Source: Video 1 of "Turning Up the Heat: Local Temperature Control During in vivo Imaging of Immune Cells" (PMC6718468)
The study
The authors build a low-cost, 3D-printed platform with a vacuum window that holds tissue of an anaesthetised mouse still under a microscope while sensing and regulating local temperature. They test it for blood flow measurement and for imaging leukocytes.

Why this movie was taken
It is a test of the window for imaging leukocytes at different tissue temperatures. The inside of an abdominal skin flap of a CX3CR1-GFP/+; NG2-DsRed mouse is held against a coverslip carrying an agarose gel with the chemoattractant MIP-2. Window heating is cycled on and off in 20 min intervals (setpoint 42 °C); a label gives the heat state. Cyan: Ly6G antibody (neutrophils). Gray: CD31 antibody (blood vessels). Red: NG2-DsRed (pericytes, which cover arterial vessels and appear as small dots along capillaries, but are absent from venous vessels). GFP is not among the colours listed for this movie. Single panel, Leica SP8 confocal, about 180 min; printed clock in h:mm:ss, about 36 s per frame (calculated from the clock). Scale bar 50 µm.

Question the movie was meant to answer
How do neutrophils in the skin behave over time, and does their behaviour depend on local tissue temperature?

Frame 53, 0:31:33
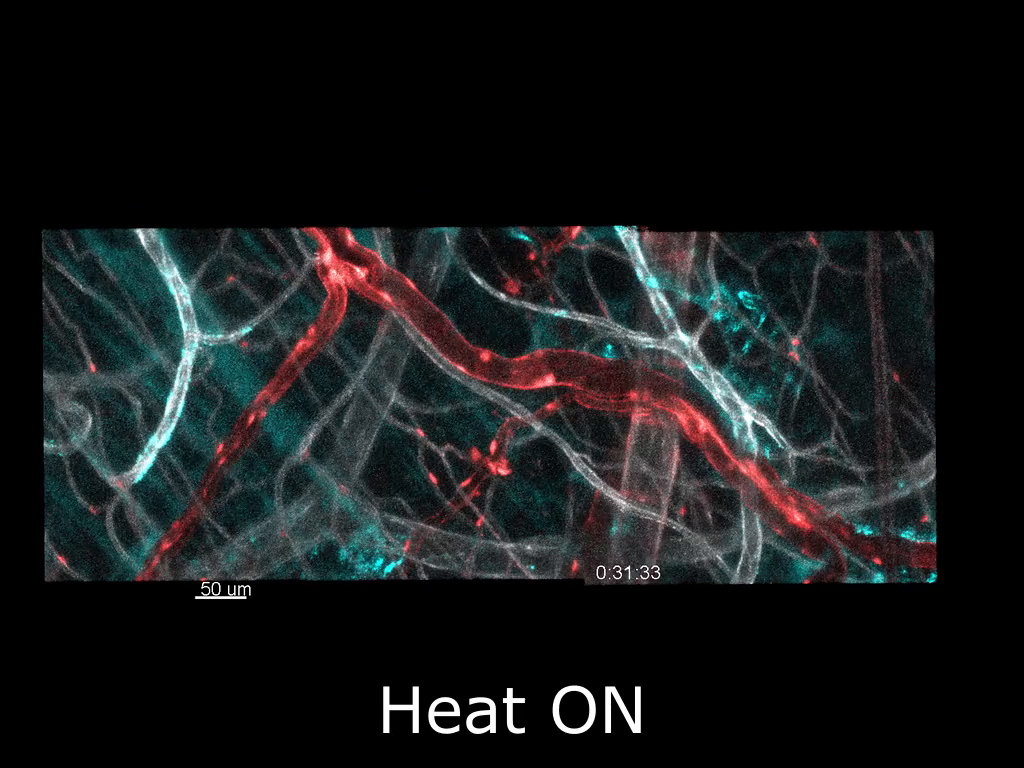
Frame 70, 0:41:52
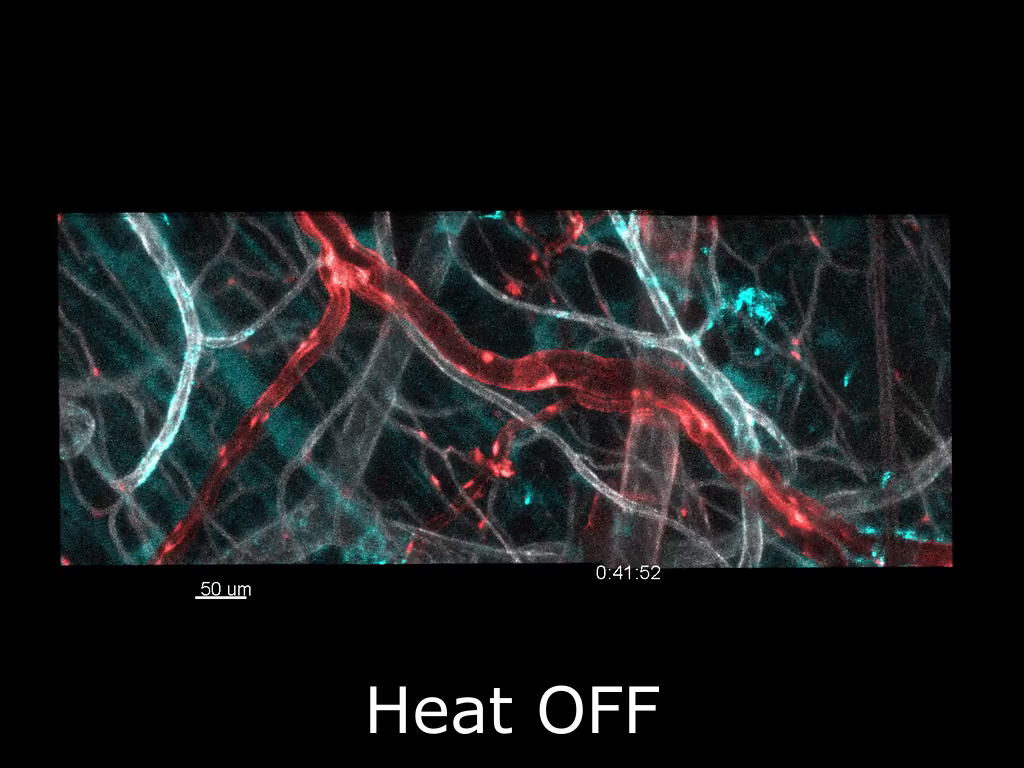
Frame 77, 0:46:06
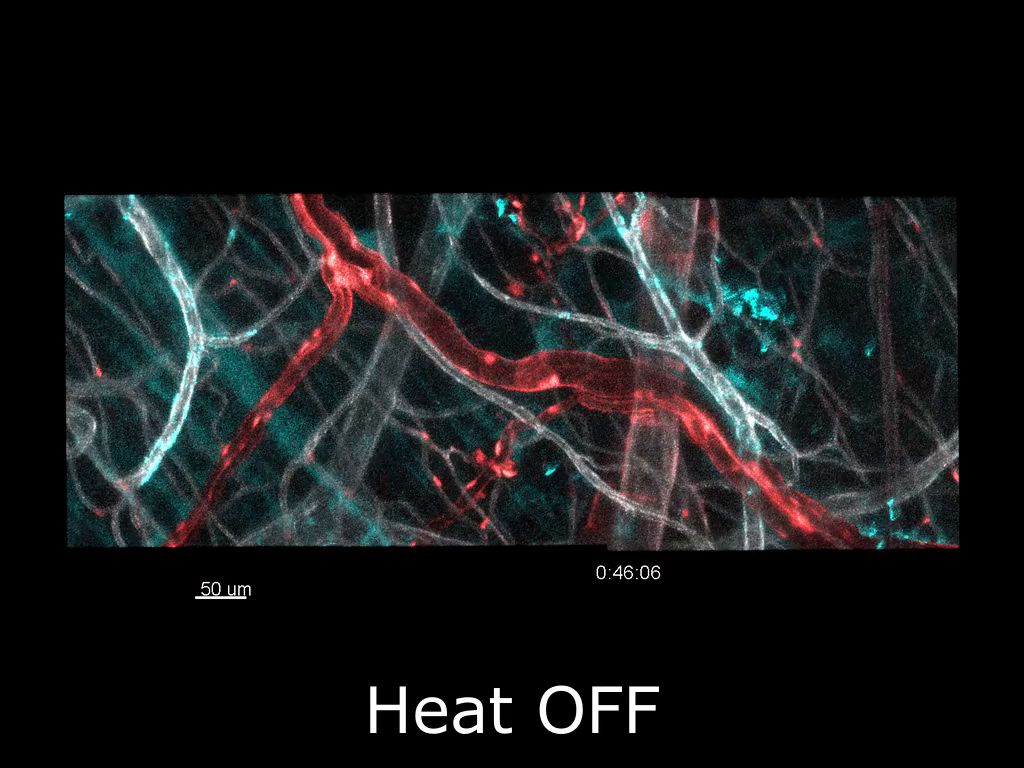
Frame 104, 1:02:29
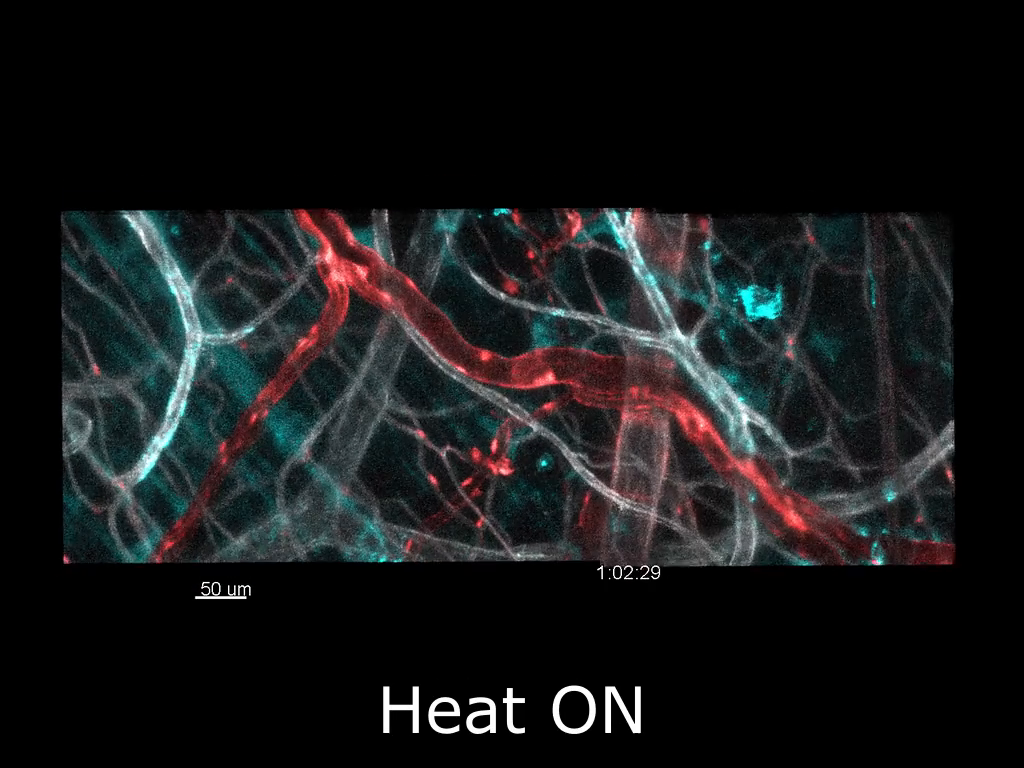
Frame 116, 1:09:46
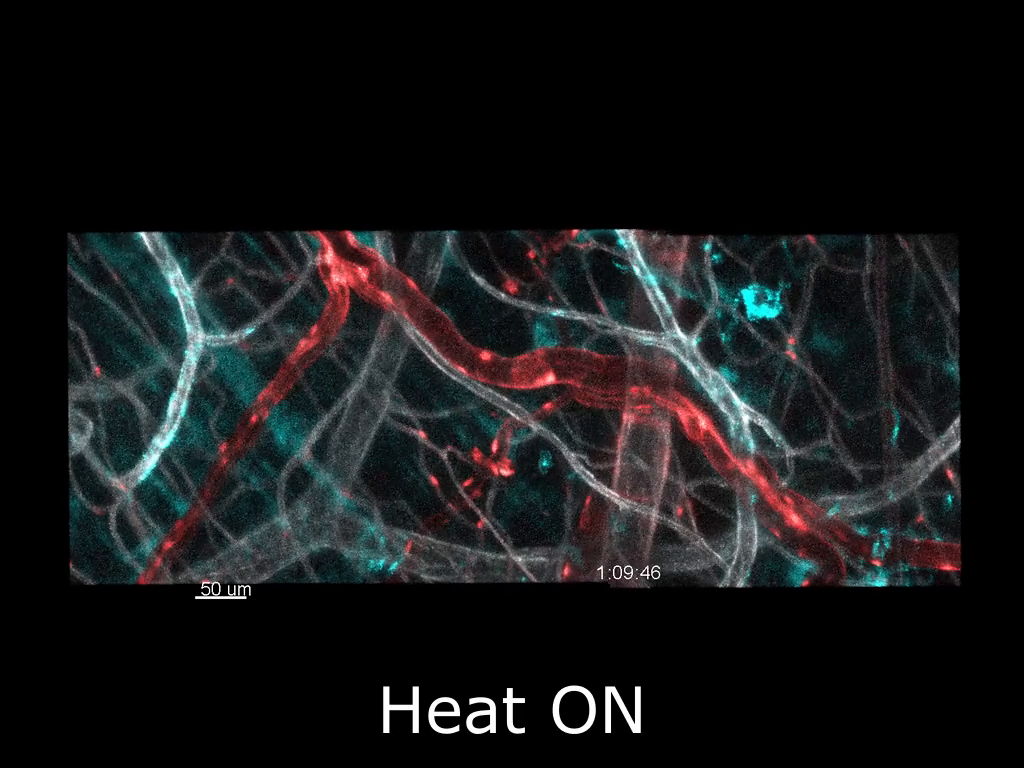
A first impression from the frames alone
The cluster begins as hollow loops and keeps an unlabelled core. Seen: the gathering cells first draw arcs and loops (about 0:25-0:31). The mass then compacts into an angular body, and darker gaps are visible inside it in many frames from about 1:16 to the end. The notes treat it as a solid mass. Inference: neutrophils may encircle an unlabelled object, such as a dead cell, a resident macrophage or a damaged capillary loop, or the centre may be dying cells that lost Ly6G. Known from other work: swarms can clear or rearrange matrix at their centre. A core present from the first loops would point to a pre-existing target.

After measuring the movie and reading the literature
A neutrophil cluster keeps a dim pocket
In one cluster of white blood cells in mouse skin, a dim, cell-sized pocket was closed in by brighter cells after about an hour and stayed until the end of the movie, but it shifted at first and lies about 20 µm from the small loops that the first cells formed, so it does not show that the cells gathered around a target.

The decisive tests, optical slices, the CX3CR1-GFP channel and a death dye, cannot be run on this movie, so what lies in the pocket is unknown. This is one cluster in one animal field.

The first reader saw neutrophils draw loops, then compact into a body with dark gaps, and joined the two. After registration on the vessels they separate. The loops are real but tiny: strands enclosing 3-7 pixels in frames 47-56, the gap in one or two curled cells. The late pocket is about 16 µm across and lies 17-22 µm to the right; the loop site becomes the brightest part of the mass. The hollow therefore does not descend from the loops.

The pocket itself persists. It is enclosed in 200 of 200 frames from frame 95, but only in 7 of 15 and 3 of 19 in the two periods before. Its place is steadier than chance: 75% of frames within 5 pixels, against 4% in surrogates. The stated refutation, gaps that jump at random, is not met. The authors' own stills, Figure 9A and Supplementary Image 3, show the same darker centre.

But it is neither empty nor fixed. Its signal is about 66, against 2-10 in tissue beside it and a cluster mean of 148. Beyond the drift of the whole cluster it shifts about 7 µm, nearly half its own width, and bright signal lay over its later site in 10 frames of 107-118 before falling. This corrected my first reading that the space was never filled. The north rim stays weak, and part of the bulk is saturated.

The walls appear west and south first, then east. That order fits cells closing around something, but also a clump that simply fills unevenly and then stops rearranging. Given the shift and the brief filling, I favour uneven packing (about 50%) over an unlabelled object (about 33%). Central cell death or label loss is possible (about 11%): the signal did fall once, but a dim pocket was already there. A labelled capillary or pericyte is unlikely, as CD31 and NG2 show nothing clear in it.

Nothing independent repeats it. Video 2 lacks Ly6G, and the nine next largest cyan blobs have no pocket but are far smaller. The paper's text, as far as I read it, treats speed and heat only. Clusters centred on dying cells, necrotic tissue or pioneer cells are established. What remains is a descriptive detail of low interest.

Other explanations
(a) Cells enclosing an unlabelled object or space (macrophage, dead cell, fibre), about 33%. For: cell-sized, persistent, west and south walls before east, dark centre in stills. Against: bright signal across its later site in 10 frames of 107-118 and a shift of nearly half its width, though a movable object could shift. No CD31 or NG2 structure is obvious there (red channel 10-19, background 10-16), so a labelled capillary or pericyte is unlikely, a CD31-negative remnant is not excluded.
(b) Central cells died or lost Ly6G, about 11%. For: signal at the later site fell from 147 (frames 107-118) to 59 (119-130); dead fragments at swarm centres are known. Against: a dim pocket was already enclosed next to it from frame 95, and the drop may simply be cells moving.
(c) Loops and core are one structure, about 2%: 17-22 µm apart.
(d) Display, compression or registration artefact, about 4%: compression patterns are seen in the red channel and the bulk saturates, but the pocket is in separate author stills.

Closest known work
Nearest: PMC9038224 (opened), review of neutrophil swarming in skin. Same: local clusters at damaged spots, dead-cell fragments often at centres. Different: no persistent off-centre dim pocket in the passages read. What is left as new is only that description, in one cluster.
PMC8298094 (opened): zebrafish swarm around a halted pioneer cell. Same: a first cell stops, others join. Different: this pocket is not at the first stopping place.
PMC7372224 (opened): zebrafish clusters at a necrotic wound core. Different: imposed laser wound, known target.
PMC11493610 (opened): review; persistent swarms displace collagen, macrophages cloak small lesions. Same: could explain an exclusion zone. Different: no matching pocket in passages read.
PMC10777075: title and opening only. PMC3879961: not available to open.

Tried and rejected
My first report called the pocket fixed and never bright; a wall-anchored check contradicted this, so enclosure of an object was lowered from 55% to 33%. First crops missed the cluster. A surrogate shuffled only inside the threshold mask kept the hole and showed no difference (77% against 77%); it was replaced. Small rings near the top edge and lower-right cells change shape and leave the field, so no replicate. Searches on hollow or ring-shaped swarms and on neutrophils around fat cells gave no direct match.

